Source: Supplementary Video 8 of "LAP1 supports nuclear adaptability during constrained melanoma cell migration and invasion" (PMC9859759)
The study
The authors compare melanoma cell lines from primary tumours and metastases, and ask what the two LAP1 isoforms, LAP1B (long) and LAP1C (shorter amino terminus), do at the nuclear envelope and in cell migration through tight spaces.

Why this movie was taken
It is a FRAP (fluorescence recovery after photobleaching) recording used to compare isoform mobility. It shows one nucleus, with a nuclear envelope bleb, of a live WM983B cell (metastatic human melanoma) stably co-expressing LAP1B-GFP and LAP1C-mRuby3. The LAP1B construct carries the M122A mutation so that LAP1C is not made from it. Only the green channel (LAP1B-GFP) is displayed, in a single panel. Per the methods, five pre-bleach values were taken, then squares of 1.3 × 1.3 µm at the main nuclear envelope and at the bleb were bleached, with fluorescence measured every second for 200 cycles. The printed clock runs from 0 to 199 s; whether it includes the pre-bleach images is not stated. 63x objective, 37°C. Scale bar 5 µm.

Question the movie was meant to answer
Where is LAP1B-GFP in this nucleus, and does its fluorescence return after bleaching at each site, how far and how fast?

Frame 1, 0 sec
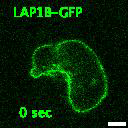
LAP1B is a single-pass protein of the inner nuclear membrane. Other work shows that its nucleoplasmic amino terminus binds lamins and chromatin (PMC7773337), while its luminal domain activates torsin ATPases (PMC4358337). In this metastatic melanoma cell LAP1B-GFP lines the nuclear envelope, tracing a thin rim around a kidney-shaped nucleus about 23 µm in its longest dimension, with only weak signal inside that probably comes from envelope above or below the focal plane. The rim is strongest along the concave side, where the membrane may be folded or tilted so that more of it lies in the optical section. A large rounded lobe makes up one end of the nucleus, partly set off by a band of LAP1B; its outer rim is labelled but fainter than much of the main envelope. From the corner of this lobe projects a small knob about 3 µm across, which is probably the bleb. Its wall is about as bright as the concave side and brighter than the lobe rim beside it, so LAP1B is not depleted there. Other work finds that lamin B varies widely between blebs (PMC11883270), so a bleb need not lack binding partners.

Bleaching tests this tethering: unbleached LAP1B must diffuse along the membrane to refill a spot, and molecules held by lamina or chromatin exchange slowly. The rim shows no gap yet, so this is the pre-bleach state.

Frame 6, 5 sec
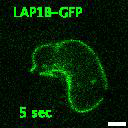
LAP1B-GFP has just been bleached at two sites. Destroying the GFP leaves the membrane and the LAP1B in place, so these dark stretches are not ruptures. The rim kept its pattern through 4 s, then at 5 s lost signal abruptly over about 2.5 µm of the main envelope on the convex side, and over about 3 µm of the wall of the small knob. This matches five pre-bleach images, so the clock includes them and recovery starts at about 5 s. The position of the second bleach supports reading the knob as the targeted bleb.

The bleb is not wholly bleached. One flank, a stub nearly 2 µm long running outward from the lobe rim, keeps most of its LAP1B signal, about a third of the bleb wall in this section. Bright envelope also resumes where the far side of the bleb joins the main nucleus.

The rim ends fairly sharply beside both gaps, so little unbleached LAP1B has entered yet. Each gap has labelled membrane at both ends to draw on, and at the bleb one of those ends lies within the bleb itself.

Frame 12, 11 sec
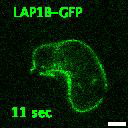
LAP1B-GFP is barely exchanging along the membrane on this timescale. Six seconds after the bleach, both the main-envelope gap and the bleached part of the bleb remain dark, and the rim still stops fairly sharply on either side of the main gap. Small shifts in those ends are no larger than the frame-to-frame noise. The labelled stub, the bleb's spared flank, also persists without a clear advance into the bleached wall.

In other cells, inner nuclear membrane proteins that are free in the ER diffuse at roughly 0.3 to 0.4 µm²/s, fast enough to spread about 2 µm in this time and noticeably refill gaps of this size. The lag at the main envelope therefore suggests that most LAP1B there is held, probably by lamins and chromatin through its nucleoplasmic domain. At the bleb, free LAP1B would by now have begun to even out between the bright flank and the dark wall next to it, so holding is likely there too, although the pool that could supply it is smaller. In this section the bleb opens broadly into the lobe, so a narrow neck is not an obvious barrier. The nucleus keeps its shape, so drift is not hiding a recovery.

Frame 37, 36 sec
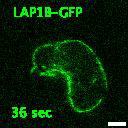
LAP1B still shows almost no exchange about 31 s after the bleach, which strengthens the case that most of it is held in place at the main envelope. The gap there has not narrowed: it remains dark over roughly 2 to 3 µm, with labelled rim ending on both sides. A protein diffusing at the free rates I quoted could spread about 4 to 5 µm along the membrane in this time, so the earlier lag was not just too short a wait. Effective movement is probably at least ten times slower, as expected if LAP1B spends most of its time bound to lamins or chromatin. A small mobile fraction could still be lost in the noise.

The bleached bleb also stays mostly dark. The labelled stub at its base perhaps reaches slightly farther along the bleb's edge, but its tip varies as much between neighbouring time points, so I do not count this as recovery. The unbleached rim remains bright, so imaging-related fading is unlikely to be masking substantial refilling.

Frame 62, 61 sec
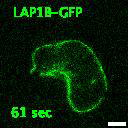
LAP1B remains largely immobile about 56 s after the bleach. The main-envelope gap is still dark over roughly 2.5 µm. The rim on either side may reach slightly farther in than at 36 s, but its faint ends vary by a similar amount between neighbouring time points, so at most a small fraction has exchanged. Holding a sharp boundary for this long fits LAP1B bound to lamina or chromatin and rebinding locally, though this movie cannot say which partner holds it.

The bleb's bleached wall is also still unfilled: the labelled stub on its spared flank has not lengthened, and the rim resumes only on the far side of the dark stretch.

The envelope itself shifts a little. The band and notch setting off the large lobe have faded into a smoother contour, and a short strand near the bleb's base has dimmed. This is probably a fold leaving the focal plane rather than loss of LAP1B, since the neighbouring rim stays bright.

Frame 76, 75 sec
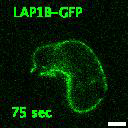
LAP1B still does not refill either bleached site about 70 s after the bleach, so most of it at the main envelope remains held in place. The gap there is dark over roughly 2.5 to 3 µm, and its edges shift no more than they do between neighbouring time points. At the bleb, the labelled stub ends where it did at 61 s. Its tip looks a little brighter at times, but this varies without a steady advance into the dark stretch.

The envelope's folds change instead. The band setting off the large lobe and the short strand near the bleb's base, both faint at 61 s, are visible again by 73 to 75 s. They probably drift in and out of the focal plane as the nucleus flexes slightly. Their return supports the view that LAP1B was not lost there, and it cautions against reading small brightness changes near the bleb as exchange.

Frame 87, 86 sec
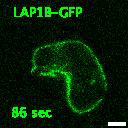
LAP1B remains held in place about 81 s after the bleach. The main-envelope gap is still dark over roughly 2.5 µm, with labelled rim ending on either side. The bleb's dark wall is also unfilled: the stub on its spared flank is no longer and looks slightly fainter now, within its usual flicker. Any exchanging pool at the main envelope must therefore be small or very slow. At the bleb the border between bright flank and dark wall has also stayed put, so LAP1B is probably held within the bleb as well as outside it.

The nuclear surface keeps flexing around this stable LAP1B pattern. The notch at the large lobe flattens around 79 to 80 s, returns to a depth of nearly 0.5 µm by 81 to 83 s, and is smooth again at 85 to 86 s. Such reversals within seconds fit small movements of a fold through the focal plane better than gain or loss of protein. A small labelled spot inside the nucleus, present since before the bleach, holds its place while its brightness flickers; it is probably an envelope infolding crossing the section.

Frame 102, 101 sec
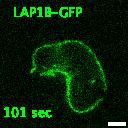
LAP1B is still almost entirely held in place about 96 s after the bleach, roughly halfway through the recording. The main-envelope gap remains dark over about 2.5 to 3 µm, with labelled rim ending on both sides as it did at 86 s. If most molecules moved at even 0.01 µm²/s, they would spread more than 1 µm in this time and visibly blur those ends. As a rough estimate, effective movement of the main pool is probably slower than that, which fits long-lived or repeated binding to lamins or chromatin.

At the bleb, the stub of LAP1B at the base is more distinct in the last few seconds, but its tip stays within its earlier range and the stretch beyond remains dark. A small change in membrane tilt or focus explains this as well as slow entry of unbleached LAP1B. The labelled spot inside the nucleus keeps its place, supporting a stable infolding.

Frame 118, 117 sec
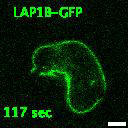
LAP1B remains held in place about 112 s after the bleach, with no clear exchange added over these 16 s. At the main envelope the gap is still dark over roughly 2 to 2.5 µm. The faint ends of the rim perhaps reach slightly closer together than at 101 s, but they differ as much between neighbouring moments, so a small, slowly exchanging fraction is possible but not shown.

At the bleb, the LAP1B stub that stood out at 101 s is a little dimmer again and no longer, and the stretch beyond it stays dark. That weakens the idea that its earlier brightening marked unbleached LAP1B entering, and favours a change in tilt or focus.

The notch at the large lobe has flattened again while the rim along it stays continuous, so the envelope probably flexes with its LAP1B attached. The spot inside the nucleus flickers but keeps its place.

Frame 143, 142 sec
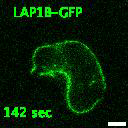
LAP1B remains held in place about 137 s after the bleach, and this interval adds no clear exchange. The main-envelope gap is still dark over roughly 2.5 µm, with the rim ending on both sides about where it did at 117 s. With more than two minutes for unbleached neighbours to enter, the persistent gap argues that most LAP1B there is stably or repeatedly bound; only a small or very slow mobile fraction could be hidden in the noise.

At the bleb, the stub changes angle and brightness from moment to moment, but its tip does not advance steadily and the stretch beyond stays dark. The labelled membrane on the other side of the bleb looks patchier at times and then more continuous, probably as folded envelope tilts through the focal plane.

The envelope moves without redistributing its LAP1B. The notch at the large lobe deepens to about 0.4 µm near 128 to 130 s, then is largely flat again from 136 s, with only a shallow step left at 142 s. More slowly, the limb of the nucleus away from the bleb has leaned about 0.3 to 0.5 µm toward the concave side since the bleach, and the gap has travelled with it, as expected if LAP1B is carried by the lamina and membrane.

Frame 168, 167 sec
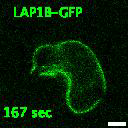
LAP1B stays held in place about 162 s after the bleach, so the long-binding reading stands. The main-envelope gap is still dark over roughly 2.5 to 3 µm, no narrower than at 142 s. The stub at the bleb's base has not lengthened. On the bleb's other side, the labelled membrane reaches slightly closer at 163 s but is back by 167 s, so I do not count that as unbleached LAP1B entering.

The envelope itself flexes more noticeably. The notch beside the large lobe deepens from about 159 s, and the concave side becomes slightly more sinuous. Near the bleb, LAP1B spreads from a fairly compact band into a broader patch with strands, probably because folded membrane tilts into the section; new protein arriving seems less likely, since the bleached stretch alongside stays dark. The spot inside the nucleus comes and goes and is no longer distinct at 167 s, as expected if an infolding drifts out of focus.

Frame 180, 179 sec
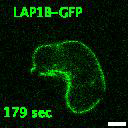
LAP1B remains held in place about 174 s after the bleach, with no exchange added that stands out from the noise. The main-envelope gap is still dark over roughly 2.5 to 3 µm, and both rim ends sit where they did at 167 s. At the bleb, the LAP1B stub at the base is brighter and more hooked at 179 s, but it was straighter at 177 s and its tip has not advanced, so membrane tilt explains it better than entry of unbleached molecules.

The envelope's folds reverse again. The strands of LAP1B near the bleb, which had spread into a broad patch, are mostly gathered back into a compact band by 179 s after flickering on the way. This supports my view that folded membrane had tilted into the section, not that protein had arrived. The notch at the large lobe flattens from about 175 s, and the spot inside the nucleus is visible again from about 171 s, as expected if an infolding drifts in and out of focus.

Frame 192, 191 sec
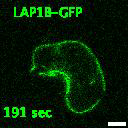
LAP1B remains held in place about 186 s after the bleach, near the end of the recording. The main-envelope gap is still dark over roughly 2.5 to 3 µm, with its rim ends where they were at 179 s. Movement of most molecules at only 0.001 µm²/s would by now have lifted the middle of the gap to about a sixth of the neighbouring rim, whereas it stays below about a tenth. The main pool is therefore probably slower than that, although a small mobile fraction could still be hidden in the noise.

At the bleb, the LAP1B stub straightens and dims by 187 s, then brightens again without its tip advancing. Membrane tilt still explains this better than entry of unbleached LAP1B. Its bright flank and dark wall have stayed side by side for three minutes, so LAP1B is probably held inside the bleb too.

The spot inside the nucleus is distinct again after its dim spell. The strands near the bleb are now much weaker than early in the recording while the band beside them is brighter, consistent with folds turning within the section and carrying their LAP1B.

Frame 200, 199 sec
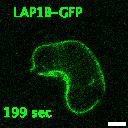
LAP1B has still not visibly refilled either site when the recording ends, about 194 s after the bleach. The main-envelope gap stays dark over roughly 2.5 to 3 µm, about as wide as just after the bleach, with bright rim on both sides. The simplest reading is that most LAP1B there is held for minutes, probably by lamins and chromatin; no more than about a tenth can have exchanged.

At the bleb, the stub is fainter and less regular at 199 s and has not advanced. The envelope bordering the bleb and the bleb's own spared flank have both kept their LAP1B, so it is probably held inside the bleb as well. LAP1C is not displayed here, but the study's companion recording of this same nucleus shows LAP1C refilling both sites, so the route into the bleb is open and the failure to refill belongs to LAP1B.

The large lobe's contour is smooth again. The limb away from the bleb has now leaned about 0.6 µm toward the concave side since the bleach, taking the gap with it. The spot inside the nucleus appears as a short curved strand, which favours an envelope infolding over noise.

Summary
LAP1B sits in the inner nuclear membrane, where other work shows that its nucleoplasmic domain binds lamins and chromatin and makes it one of the least mobile proteins there (PMC7773337). In this metastatic melanoma cell, LAP1B-GFP lines the rim of a kidney-shaped nucleus and is brightest along the concave side and around a small knob, about 3 µm across, that is probably the bleb (0 to 4 s). At 5 s the bleach destroyed GFP over about 2.5 µm of the convex main envelope and about 3 µm of the bleb wall, sparing one flank of the bleb. Only unbleached LAP1B moving in along the membrane, or new protein, could then restore the signal.

Neither happened visibly. Both sites were dark at 36 s, 101 s, 167 s and 199 s, while the neighbouring rim stayed labelled. LAP1B is therefore probably held for minutes by lamins, chromatin or both. The nucleus was not rigid meanwhile: the notch beside its large lobe came and went within seconds, folded membrane near the bleb spread and gathered, and the limb away from the bleb leaned about 0.6 µm toward the concave side by 199 s. The gaps travelled with these movements, so the envelope carries its LAP1B along.

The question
LAP1B-GFP is at the nuclear rim and, before bleaching, in the bleb, where it is at least as bright as in the adjoining lobe rim (0 s). The main-envelope gap does not narrow from 5 to 199 s; compare 36, 101, 167 and 199 s. Its middle stays below about a tenth of the neighbouring rim when averaged over several seconds, apart from brief noise, so at most a small fraction exchanged in 194 s. The main pool probably moves more slowly than 0.001 µm²/s. With no clear recovery, I can give no half-time.

The bleb's bleached wall also stays dark, at a few per cent of its starting brightness, and the spared flank does not spread into it. Poor supply is an unlikely full explanation. In the study's companion recording of this nucleus (Supplementary Video 9), LAP1C-mRuby3, bleached at the same places, fills in from the gap's ends at the main envelope and also refills the bleb. Corrected for fading, it returns by 190 to 199 s to about 70% of its starting level at the main envelope and about 58% at the bleb, where it is still rising. LAP1B is thus far less mobile than LAP1C in this one nucleus, at both sites. In HeLa cells too, LAP1C is more mobile, and losing lamins A/C and B1, or LAP1B's chromatin-binding region, frees LAP1B (PMC7773337). Which partner holds it here is not shown.

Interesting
LAP1B marks a spot inside the nucleus from before the bleach. It keeps its place, dims between about 145 and 168 s and is a short curved strand at 199 s. LAP1C marks the same spot in the companion recording, so it is real envelope membrane rather than noise. It is probably an infolding; I am fairly confident. Z-stacks with lamin and ER-membrane markers would show whether it joins the surface.

The notch beside the large lobe flattens and returns within seconds, for example at 79 to 86 s, while one limb of the nucleus leans slowly. Cytoskeletal forces may bend a compliant envelope, although focus drift could contribute to the notch; confidence in the cause is low. Fast 3D imaging before and after acute actin or microtubule disruption would separate these.

LAP1B stays brightest along the concave side. The strands near the bleb fade to less than half their early strength by 199 s, while the band beside them brightens slightly. This could be slack, folded envelope turning within the section, or locally denser LAP1B. Folding seems likelier, with moderate confidence, because LAP1B barely moves along the membrane. Comparing LAP1B with a general membrane marker and lamins in 3D, or by electron microscopy, would distinguish extra membrane from enriched protein.

